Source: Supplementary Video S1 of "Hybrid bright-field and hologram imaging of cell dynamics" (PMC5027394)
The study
The authors build a microscope that records a bright-field image and an in-line hologram of the same sample simultaneously, and test it on mouse T-cells (cultured blasts from DO11.10 mice, 7-9 µm in diameter) on a monolayer of bEnd.3 mouse endothelial cells activated with TNF-α, in a flow channel at 37 °C.

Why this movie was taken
It shows T-cells on the endothelial layer with both kinds of image. Nothing is fluorescently labelled; grey levels are light intensity. Top: bright-field, generally set about 5 µm above focus. Bottom: the same field reconstructed numerically from the green-laser (532 nm) hologram at z = 0.14 mm reconstruction depth, after subtracting an averaged background. Printed words mark T-cells (red) and an endothelial cell (yellow). 40x objective; recorded at 1 frame per second; the clock runs from 1 s to 249 s. In these experiments T-cells were loaded at 0.25 dyne/cm², then shear was raised gradually to 2 dyne/cm²; the shear and flow direction in this clip are not stated. No scale bar.

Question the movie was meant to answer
What do the T-cells do on the endothelial layer over time, and what can be seen of each cell type in each panel?

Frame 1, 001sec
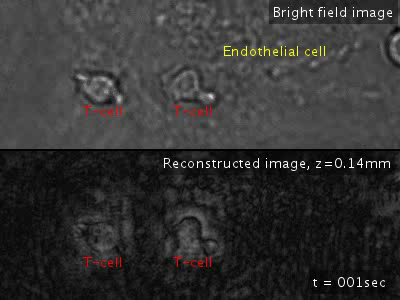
The system is a model of an inflamed vessel wall: T-cell blasts brought in by flow onto a bEnd.3 brain endothelial monolayer. TNF-α is known from other work to raise VCAM-1 on bEnd.3 cells and make more T-cells stick (PMC5454913), and inflamed endothelium also carries ICAM-1; T-cell integrins bind these, stop the cell against shear, and let it spread, polarise and crawl, sometimes across the layer. The movie asks which of these steps the T-cells take over about four minutes.

Both labelled T-cells already look adherent and polarised rather than spherical. One is drawn out into points at opposite ends; the other has a rounded body with a thin-looking margin on one side and a bright knob on the other, probably a uropod, the contractile rear, though only movement will show which end leads. An unlabelled round cell at the field edge could be a T-cell that has not spread. The endothelial cells are thin and flat, so bright-field shows them only as granular texture, probably organelles and cell margins.

The hologram keeps the outlines of both T-cells, including the knob, but almost none of the endothelium, since subtracting an averaged background removes whatever stays still. One frame cannot show whether the T-cells are crawling or arrested.

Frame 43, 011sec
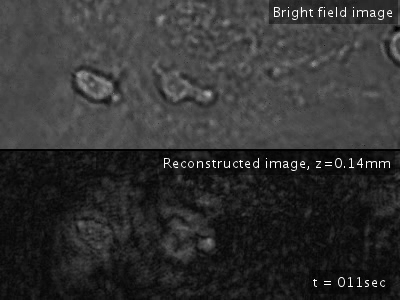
The second T-cell is reshaping actively: its body shifts away from the knob and throws out a thin, pointed process on the far side, while the knob barely moves and stays joined by a lengthening neck. This supports the knob being a uropod, with actin-driven protrusion probably pushing the opposite side forward and myosin contraction yet to pull the rear along. So far the cell has stretched rather than travelled. Most of this change comes after about 5 s.

The first T-cell rounds up into a smooth oval. Its far point does not pull back: that end holds its place while the body widens up to it and fills out its shape, and the small knob at the end nearer its neighbour draws in by about a tenth of the cell's length. Cortical contraction at the rear, pushing cytoplasm toward a held front, would probably do this.

The endothelial texture and the round cell at the edge hold still, so stage drift does not explain these changes, though flow could still contribute. In the hologram, the second cell's smooth arched outline breaks up while its knob brightens, probably reflecting altered thickness or height.

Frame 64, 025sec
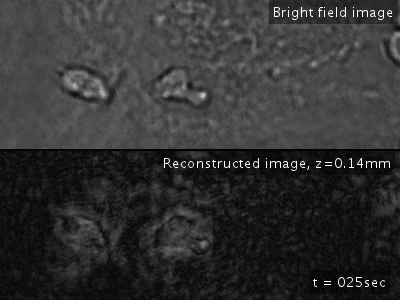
The first T-cell now crawls: it pushes a point out from the end away from its neighbour, and the whole body follows, shifting by roughly a quarter of its length, mostly after 17 s. Its earlier rounding was therefore a pause between protrusions, and the small knob marks its rear. A thin dark line remains behind that end, perhaps trailing membrane still attached to the endothelium or the edge of a thin lamella.

The second T-cell mainly gathers in its rear. The neck shortens and the knob moves toward the body, which strengthens the uropod reading and suggests myosin-driven retraction. Meanwhile its pointed process gives way to a broad, rounded margin, and the hologram regains a smooth arched outline as the knob dims.

Both cells advance or contract toward the same side, while the endothelium and edge cell stay put. Flow may bias them, but repeated reshaping argues against passive sliding.

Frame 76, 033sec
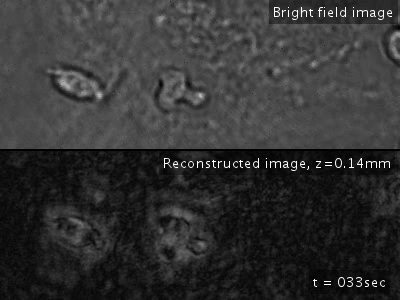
The first T-cell keeps crawling in the same direction, now front first. Its leading end draws out into a longer, finer point and advances by roughly a quarter to a third of a cell length, while the bright rear tip follows by only about a tenth, so the cell lengthens. Protrusion is probably outrunning rear release for the moment. The dark line behind it holds its place as the cell moves off. It could be a tether left stuck to the endothelium, but it may equally be a fixed endothelial feature, which weakens my trailing-membrane reading.

The second T-cell changes direction of protrusion rather than position. From about 29 s its body pushes a new lobe out sideways, leaving an indented front between two lobes, while the knob and neck hardly move. Probably two actin-driven fronts are competing, with the rear still anchored, as crawling T-cells often do when choosing a path. Its body also looks paler in bright-field, and dark patches appear in both lobes of the hologram, perhaps as it flattens there. Two neighbours behaving so differently fits self-driven motility better than flow alone.

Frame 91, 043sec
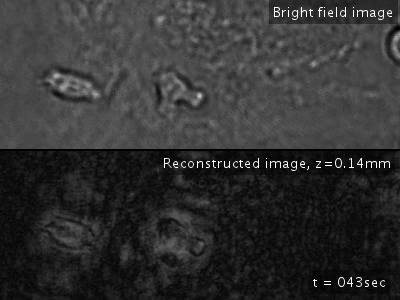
The first T-cell now reorganises its front more than it travels. The fine leading point persists until about 37 s, then gives way to a blunt margin with tiny projections, while the rear tip advances only slightly. The single narrow protrusion has probably been replaced by a broader actin-driven edge, perhaps to sample more endothelium before the next step. The dark line stays in place and is now clearly separate from the rear, further favouring a fixed endothelial feature over a tether.

The second T-cell resolves its two-lobed front into a roughly triangular body. Its upper lobe sharpens into a corner and the indentation flattens. The lower lobe loses its crisp rim but its pale margin still reaches as far as before or slightly farther, so it is probably thinning rather than withdrawing. The hologram's dark patch in that lobe almost disappears by 41 s and returns, fainter than before, by 43 s. The neck broadens, but the uropod holds its place, so the rear is still anchored and the cell has made little net progress.

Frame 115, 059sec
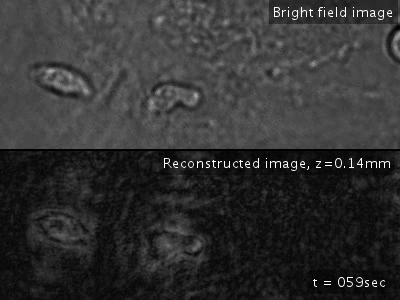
The second T-cell now settles the contest between its two fronts, and the lower lobe wins. That lobe swells out at about 45-47 s, when its hologram patch also sharpens. From about 51 s the upper corner instead sinks back, leaving a smooth, arched cell by 59 s that bends from the rear into the surviving lobe. The lobe's granular margin reaches a little farther from the knob's side, while the knob advances slightly and its narrow neck fills out. Probably actin assembly is now concentrated at one front, while myosin contraction draws in the losing lobe and the rear, though the knob still shows as a distinct ring in the hologram.

The first T-cell takes another step in its original direction. A tiny front projection is absorbed after about 47 s, and the cell moves on by roughly a sixth of its length at a steady pace through the whole interval, as a smooth spindle with a faint, probably thin leading margin. Its rear keeps pace, so its polarity outlasts each reshaping of the front.

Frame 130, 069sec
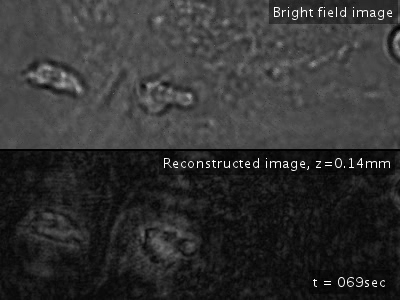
The second T-cell now turns reshaping into travel, led by its front: the front advances by about a fifth of a cell length and the uropod by about a tenth, in the direction the first cell is crawling. From about 63 s the smooth arch breaks into a broad, ragged front with a sharp upper corner and small projections, while the lower margin also fills out. The lower lobe's win was therefore temporary, and actin assembly has probably spread across the whole leading side. The neck narrows again as the knob follows at about half the front's pace, so the rear is probably releasing its grip and being pulled or squeezed forward. In the hologram the body and knob become two sharply outlined compartments. The faint arc ahead of them has no matching cell edge in bright-field and shifts along with the cell, so it is probably diffraction rather than a lamella.

The first T-cell advances by about a seventh of its length, putting out a small pointed front from about 61-63 s as its rear follows. The endothelium and round edge cell stay put, so both T-cells are truly migrating, though flow may still bias their shared direction.

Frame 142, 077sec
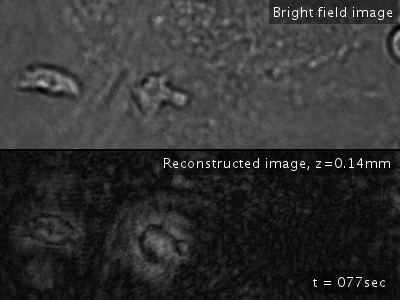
The second T-cell keeps advancing but now splays its front, while its uropod follows by about a tenth of a cell length. By 73 s the body is angular. By 77 s its leading side has a raised upper lobe and a straight, dark-edged margin slanting down to a ragged lower corner, whose rim has faded in bright-field. Actin is probably pushing out a broad, thin sheet there, while myosin pulls in the flanks beside the neck. In the hologram, the body instead becomes a rounder, dark-rimmed compartment with a brightening centre, so the optical path through the cell is changing. Flattening of its margins could explain this, as could a change in height. A first dip into the endothelium is possible, but the distinct body and knob give no clear evidence of it.

The first T-cell puts out a forked front by 73 s, then extends the lower side as a tapered margin. Its front advances farther than its rear, so it lengthens into a crescent and veers slightly. The endothelium stays still.

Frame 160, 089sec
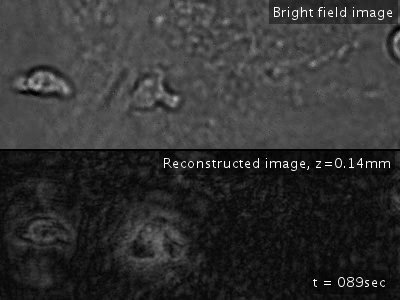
Both T-cells are now in the contraction half of their crawling cycle: their rears catch up while their fronts barely gain ground. The first cell's rear tip advances by roughly an eighth of its length, turning the long crescent into a shorter, humped body. Myosin is probably pulling the rear in and pushing cytoplasm into the middle. Its forked front blunts by about 79-81 s, and a small, narrow tip reappears by 89 s.

The second cell's uropod moves forward by about a seventh of the cell's length. Its slanting, ragged front fills out from about 81 s into a curved lower margin, which flattens into the base of a triangle, while the upper lobe narrows to a spike. The paler, granular body suggests spreading into a thinner sheet. From 83-85 s the hologram's bright centre gives way to a dark patch in the lower front, and the knob loses its ring. That agrees with thickness or height being redistributed. Partial entry beneath the endothelium could look similar, but the front keeps nearly all its bright-field contrast, which favours crawling on top. The bright uropod alone would not decide it: in the study's companion clip a bright spot stays behind at the rear after a T-cell's body has crossed.

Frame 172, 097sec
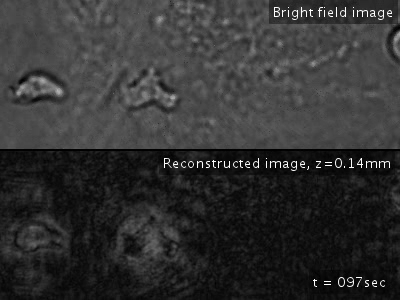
The second T-cell returns to protrusion: its front spreads about a fifth of a cell length by 97 s, starting around 91-93 s, while its uropod barely moves. The new margin is pale, granular and weakly outlined, as expected of a thin actin-driven sheet, and it now reaches the dark endothelial line. Small dark notches roughen its upper edge from about 93 s, perhaps ruffles, and the neck broadens as the underside arches. The hologram's dark patch shifts forward with the front, but the cell's outline stays diffuse. A front slipping beneath the endothelium would also lose contrast, but the front loses only a little and still stands out well above the endothelial texture, so crawling on top is favoured.

The first T-cell keeps stepping forward. Its rear advances by roughly an eighth of its length and its front by less, so it shortens. By 95-97 s its narrow tip gives way to a ragged, blunt front, and the body bends into an arch, veering slightly sideways. Its polarity again outlasts this front remodelling.

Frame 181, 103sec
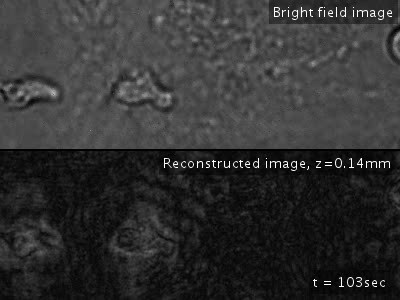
The second T-cell turns its thin, spread front into a compact leading body and moves on. Most of the change comes after 101 s, and over the interval the front advances by roughly a seventh of a cell length, onto the dark endothelial line, while the uropod follows by about half that. The ragged lower corner and upper spike draw in, the neck narrows, and the knob becomes a distinct round compartment again. Cytoplasm is probably flowing into the new front while cortical contraction trims the flanks. The front regains a crisp, dark outline, which further weakens the idea that it was slipping beneath the endothelium, although a change in height could also sharpen it. In the hologram, the dark front patch shrinks to a faint, finely outlined spot.

The first T-cell returns to protrusion, lengthening until its roughened front reaches the field edge, so its full extension can't be measured. Its rear advances less, by under a tenth of its length, and its arched body straightens. The endothelial texture stays still, so both cells are still migrating.

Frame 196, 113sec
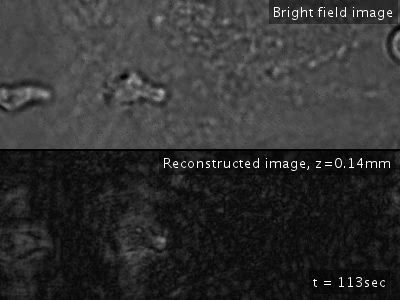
The second T-cell spreads its front out again, undoing the compact body it had at 103 s. By 105 s a small rounded lobe rises from its upper side. This could be a membrane bleb pushed out by cortical pressure or a ruffle, and it is absorbed into a peaked, dark-notched margin by 109-111 s. By 113 s the front has reached about a tenth of a cell length farther, but its crisp rim has broken into pale, granular patches. The uropod follows by a similar distance, and the neck thickens into a stubby tail, so the rear stays coupled to the front.

In the hologram, the body's sharp outline dissolves while the uropod brightens from about 109 s, so optical thickness or height is probably being redistributed toward the rear. The fading front reopens the possibility of a dip beneath the endothelium, but a thin sheet on top would look similar.

The first T-cell is crawling out of view. Its rear advances and tapers, and its visible body becomes slimmer and smoother, though its front can no longer be judged.

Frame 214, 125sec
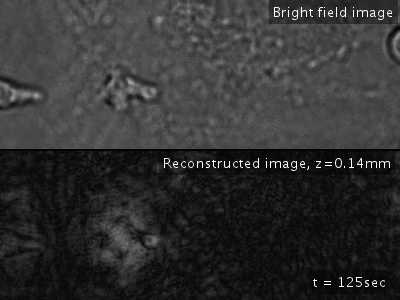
The second T-cell spreads its front sideways while hauling in its rear. The uropod advances by about a seventh of a cell length and the front by a similar distance, much of it in a push after about 119 s, so the cell moves on without changing length. The dark notch on its upper edge fades by about 119 s. From 121-123 s a lower lobe pushes out, leaving a broad, ragged fan with upper and lower corners on a tapered neck. Probably actin assembly is distributed across several small fronts, while myosin contraction drives cytoplasm forward from the rear.

In the hologram, a dark outline tightens around the neck and uropod from about 115 s, and the body brightens around small dark patches, consistent with redistributed thickness. Dark rims return to parts of the bright-field front, which weakens the case for a dip beneath the endothelium without excluding it.

The first T-cell's rear keeps advancing and tapers into a narrow tail behind a wider body at the field edge, as expected of a rear being drawn along. The endothelial texture stays still.

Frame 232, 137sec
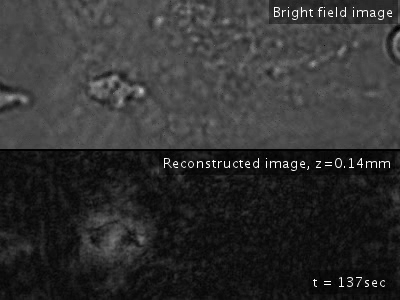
The second T-cell gathers its splayed front into a compact body while moving forward about a fifth of a cell length, with front and uropod covering similar distances. Most of this travel comes by about 133 s. The lower lobe draws in first, leaving a peaked, diamond-shaped cell by 131-133 s. The upper peak then sinks, and by 137 s the cell is a dark-rimmed oval with a short neck. Probably one forward-facing actin front has replaced the competing lobes, while cortical myosin contraction trims the flanks and pulls the uropod close.

The hologram follows the same sequence: a dark arch forms over the body from 127 s and flattens by 135-137 s, as the uropod loses its clear ring. The whole body's return to a fairly continuous rim in bright-field further weakens the case for a dip beneath the endothelium, though height changes could contribute.

The first T-cell keeps crawling out of view, its narrow tail advancing steadily by a similar distance. The endothelial texture stays still.

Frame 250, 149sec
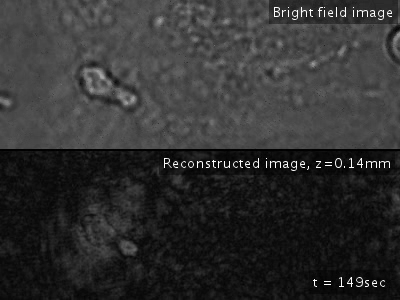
The second T-cell changes heading, swinging from a compact oval into an oblique "hand-mirror" shape. Its front edges forward by about a tenth of a cell length and veers to its upper side. The uropod swings the opposite way, mostly by 143 s, and only then moves forward. The lower flank draws in as the body narrows, and by 149 s a pinched neck separates it from the uropod. Probably one actin front has shifted toward the upper side, while myosin contraction trims the flank and realigns the rear behind it.

Bright-field shows a bright body with a continuous dark rim, suggesting a thicker, less spread cell and offering no support for a dip beneath the endothelium. In the hologram, the uropod becomes a sharp, separate compartment from about 145 s while the body dims. The rings appearing only at 143 s, without a bright-field counterpart, are probably something carried past in the flow above.

The first T-cell has almost left, with only its narrow tail visible, while the endothelium stays still.

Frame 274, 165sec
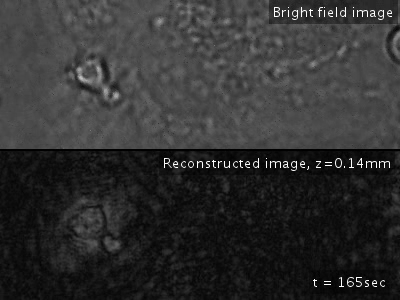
The second T-cell is in the contraction half of its cycle again, with its rear outpacing its front. The uropod advances by about a quarter to a third of a cell length at a fairly even pace, while the front gains roughly half to two-thirds as much and still veers to its upper side. The cell therefore shortens and its body rounds up, consistent with myosin pulling the rear in and squeezing cytoplasm forward through the persistent narrow neck.

From about 157 s the leading rim becomes ragged, and by 165 s small projections stand out ahead of it, probably actin-driven ruffles or spikes beginning the next protrusion. In the hologram a dark arc sharpens around the body's upper and rear margins from 157 s. The uropod stays bright and round until 161 s, then dims and becomes two-lobed, perhaps as its membrane folds while retracting. The body's strong dark rim in bright-field, deeper than in the first two minutes, favours a compact cell crawling on top.

The first T-cell's tail has now left the field, while the endothelium stays still.

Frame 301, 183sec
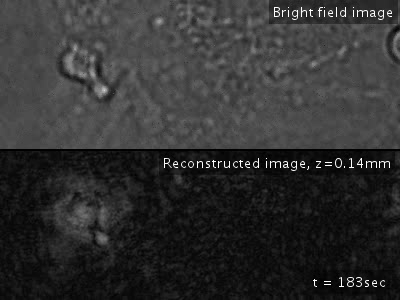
The second T-cell switches from rear contraction back to protrusion, and its front spreads toward the upper side it has favoured since its turn. The uropod makes most of its move by about 173 s, roughly a fifth of a cell length, and its two lobes merge into one compact knob. The folding I suggested was therefore brief. The body then keeps moving ahead, stretching the neck. From about 169 s a pale cap brightens ahead of the upper margin, and by 183 s it is a broad, bumpy edge with a weak rim. One of its bumps sits on an endothelial spot that was already there, so the sheet may be smaller than it looks. The small projections on the older leading side are absorbed into a smooth, dark-rimmed margin. Actin assembly has probably moved to the upper side, where a thin ruffling sheet is forming.

In the hologram, the dark arc breaks down from 171 s, leaving only a line along the rear flank while the body's centre brightens, consistent with redistributed thickness. The pale edge could also be slipping beneath the endothelium, but the rest of the body keeps its strong bright-field rim, so there is no sign that the whole cell is crossing. The endothelium stays still.

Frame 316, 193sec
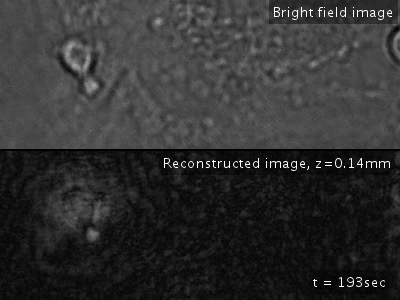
The second T-cell turns its thin, ruffled front into a compact leading body while its rear catches up. The broad, bumpy upper margin draws in by about 187 s, leaving a smooth teardrop with a continuous bright edge. The uropod advances fairly steadily by roughly a fifth of a cell length, whereas the front gains somewhat less, mainly toward the upper side. Cortical myosin is probably trimming the ruffles and pulling the rear along. The uropod also swings further behind the body, so the cell's axis now lines up more closely with its new heading. As the rear moves off, it clears the fixed dark endothelial line.

In the hologram, the body's bright centre fades after about 187 s and a dark arc forms at its upper front, consistent with cytoplasm being redistributed, while the uropod remains compact and bright. The front's recovered outline weakens my suggestion that the pale edge was slipping beneath the endothelium. The endothelial texture stays still.

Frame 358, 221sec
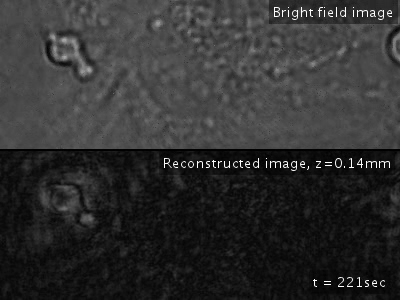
The second T-cell completes another crawling cycle and turns partly back toward its earlier heading, the way the first cell left. From 197-201 s its smooth teardrop grows a corner on that side. By 207 s it has become a wide triangle with a bumpy, finely spiked leading edge, probably several small actin fronts competing. The upper and leading corners persist at 211 s, then the leading one broadens. By 221 s the cell has gathered into a compact, dark-rimmed body on a distinct neck.

The uropod mostly shifts sideways at first, then advances after about 207 s, fastest after 215 s. It ends roughly a quarter to a third of a cell length from its start, consistent with myosin pulling in the rear once the front is established.

In the hologram, a dark patch in the leading lobe becomes a small ring by 215 s, then merges into one outlined body, probably as cytoplasm fills that side. The body's continuous dark rim still favours crawling on top. The endothelium stays still.

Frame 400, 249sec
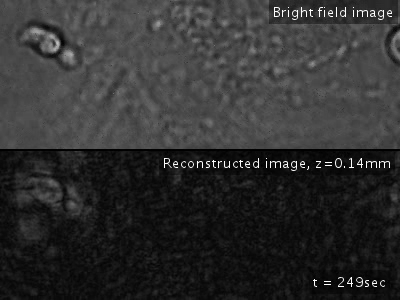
The second T-cell runs one more crawling cycle, rear first and then front. By 229 s its uropod draws up and rounds into a bright knob and the long neck shortens, probably through myosin contraction, leaving a compact oval body. From about 239 s a small lobe emerges at the upper leading corner, and by 249 s it is a curved, tapering front with a pale tip, probably driven by actin. Overall the uropod advances about two-fifths of a cell length, half of it by 229 s, and the front a similar distance, mostly after 237 s. The bulkiest part of the body, a bright ring behind the new front, may contain the nucleus.

In the hologram, dark lines separate body from uropod, which loses its clear bright spot from about 229 s as height or thickness shifts.

The endothelium and the edge cell, which never visibly spreads, stay still. Over four minutes both labelled T-cells crawled the same general way, possibly biased by flow. Neither visibly completed a crossing, though the first left the field.

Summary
TNF-α-activated endothelium is known from other work to display adhesion molecules such as VCAM-1 (PMC5454913) and ICAM-1, which let T-cells stop against flow, polarise and crawl. Both labelled T-cells are already adherent at 1 s, and they go on to crawl in the same general direction. The first crawls as a smooth, tapered cell with little rear knob (59 s), reaches the field edge by 103 s, and has left by 165 s. The second keeps a knob-like rear, probably a uropod. It mostly reshapes for the first minute, shifting only about a third of a cell length as fronts appear and compete, then travels more steadily. It narrows and turns by 149 s, and by 249 s has covered two and a half to three cell lengths. It spreads a ragged front, probably by actin assembly, then gathers into a compact body as the rear is drawn in, probably by myosin, though the two often overlap. The endothelium stays still throughout, and neither T-cell visibly completes a crossing.

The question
The movie answers partly. It clearly shows two T-cells polarising, reshaping and crawling (1, 59, 103, 149 and 249 s), but not rolling, capture or completed transmigration. In the study's companion clip, a T-cell that crosses loses its strong bright-field rim and leaves a pale body outline beside a bright spot. Here the second cell's body keeps its rim, and its contrast rises after about 140 s, which favours crawling on top, though a brief dip of a thin front cannot be excluded. Flow may bias the shared direction: in other work T-cells crawl upstream on ICAM-1 and often downstream on VCAM-1 (PMC10651737), but the flow direction here is not given. Bright-field shows T-cell rims, ruffled fronts and rears, with endothelial cells as granular texture and faint lines. The hologram shows T-cell body, neck and uropod as changing compartments (59, 149, 249 s), but the stationary endothelium and round edge cell are largely lost, as expected after background subtraction. Its contrast mixes thickness, height and diffraction, so at this one depth it does not settle whether a T-cell lies above or below the endothelium.

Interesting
First, the second T-cell keeps one rear through every front remodelling and turn, and the uropod swings round behind each new heading (149, 193 s). The rear may carry the cell's polarity memory. In other work T-cells that lose a stable uropod, after microtubule disruption, turn more often, and blocking ROCK restores it (PMC2808253). I am confident of the pattern, not the mechanism; labelled myosin and actin, with ROCK inhibition, would test it.

Second, a dark endothelial line lies where the first cell began. The second cell crosses it from about 103 to 193 s without an obvious stop, and it is uncovered unchanged at 249 s. If it is a junction, T-cells can pass over a possible exit without using it. I am confident it is fixed, unsure it is a junction; VE-cadherin or PECAM-1 labelling would tell.

Third, the uropod sometimes becomes a bright, separate hologram compartment while the body dims (149 s). It may be lifting off the endothelium, a tentative reading that fits the detached, upward-pointing uropods described for T-cells on ICAM-1 (PMC10651737). Reconstructing the same holograms at several depths, or confocal imaging of labelled membrane, would test it.

